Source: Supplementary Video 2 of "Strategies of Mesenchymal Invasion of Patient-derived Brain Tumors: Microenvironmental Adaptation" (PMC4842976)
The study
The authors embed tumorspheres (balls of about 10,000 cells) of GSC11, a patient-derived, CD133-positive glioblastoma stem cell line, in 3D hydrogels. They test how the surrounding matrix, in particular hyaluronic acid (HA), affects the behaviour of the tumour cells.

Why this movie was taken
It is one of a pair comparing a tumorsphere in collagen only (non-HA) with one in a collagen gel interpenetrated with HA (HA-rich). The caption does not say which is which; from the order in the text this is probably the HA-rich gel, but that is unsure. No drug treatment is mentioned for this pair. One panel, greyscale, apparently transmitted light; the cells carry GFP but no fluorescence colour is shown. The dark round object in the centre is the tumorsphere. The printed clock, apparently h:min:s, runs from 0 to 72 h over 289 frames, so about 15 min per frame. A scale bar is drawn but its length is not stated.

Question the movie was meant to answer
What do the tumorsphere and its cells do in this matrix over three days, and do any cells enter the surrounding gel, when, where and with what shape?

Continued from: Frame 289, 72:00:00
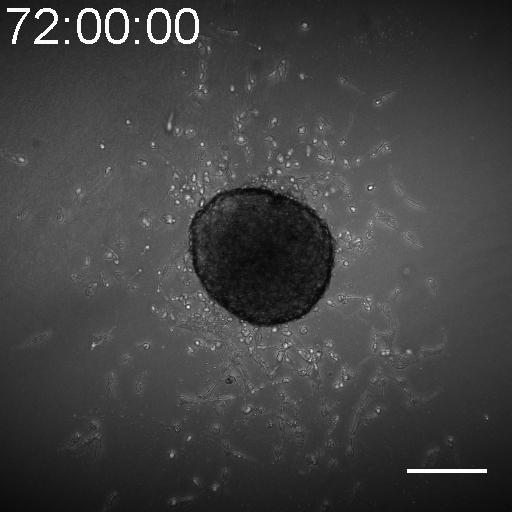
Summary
The tumorsphere acts as a cohesive reservoir of glioblastoma stem cells that releases single cells into the gel. Rim cells push out from about 2.5 h and form a fringe by 3.5 to 5 h. At least one early escapee is slender at 4 to 6 h and then rounds up; most stay within about a third of a sphere diameter until 12 h and look rounded, although focus probably hid some processes.

Slender pioneers lead from about 17 to 23 h, reaching 0.75 diameters at 23:30 and more than one by 30 h. Repeatedly, from as early as 8 to 10 h, a cell extends a thin process and later moves its body along it, a cycle of reaching, probably gripping, and hauling. By 39 h invaders form a broad cloud. From about 47 h many lie or crawl across the radial direction and at least one turns back, yet the cloud keeps spreading: the gel area holding cells grows by roughly 40% between 47 and 65 h, and the left and right fronts still move out. At 72 h the margin is closed and the sphere is wider than at the start. Proliferation may replace lost cells, but flattening is not excluded.

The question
The cells clearly leave the tumorsphere and invade this matrix. The margin is closed at 0 h, escapees surround much of it by 7:15, most densely below, and the cloud passes one diameter by 39 h, extending in all sectors by 48:15 and 72:00. From 30 h invasion is deepest above and below, where the field edge then hides the true front, and the left and right sides follow later. Cells range from rounded to slender with long processes, moving singly or in brief files rather than as a solid sheet.

The movie answers when, where and with what shape clearly, although focus makes exact shape counts unreliable. In the paired movie a smaller sphere already has processes by 1 h and long slender cells within 2 to 4 h, and its cells finally cover about a third more gel. The two matrices therefore may favour different modes, but each is a single sphere of different starting size and neither gel is labelled, so the effect of HA cannot be read from them.

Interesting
First, the sphere grows steadily while losing cells, becoming about 25% wider and 12% taller, with about 45% more projected area, and its margin turns smooth and dark. Rim proliferation, flattening or swelling could explain this. The enlargement is certain, the cause is not; most of the core's paling is a uniform haze and so does not show thinning. EdU labelling and 3D imaging of sphere height would separate them.

Second, specks in the gel keep nearly the same positions as cells crawl past, within about 2% of a sphere diameter wherever cells do not cover them. Invasion may need little net, long-range pulling on the gel. Confidence is low to moderate, because specks may lie on the glass and local traction would be missed. Embedded beads with traction microscopy, with or without myosin inhibition, would test it.

Third, many late invaders turn across the radial direction, usually where a process had already pointed in the cells that could be followed. Fibres or pores may guide them, or they may have met a gel surface. The turning is clear in several cells, the reason is a guess. Fibre reflection imaging with 3D tracking of GFP cells, in gels with aligned or random collagen, would distinguish these.

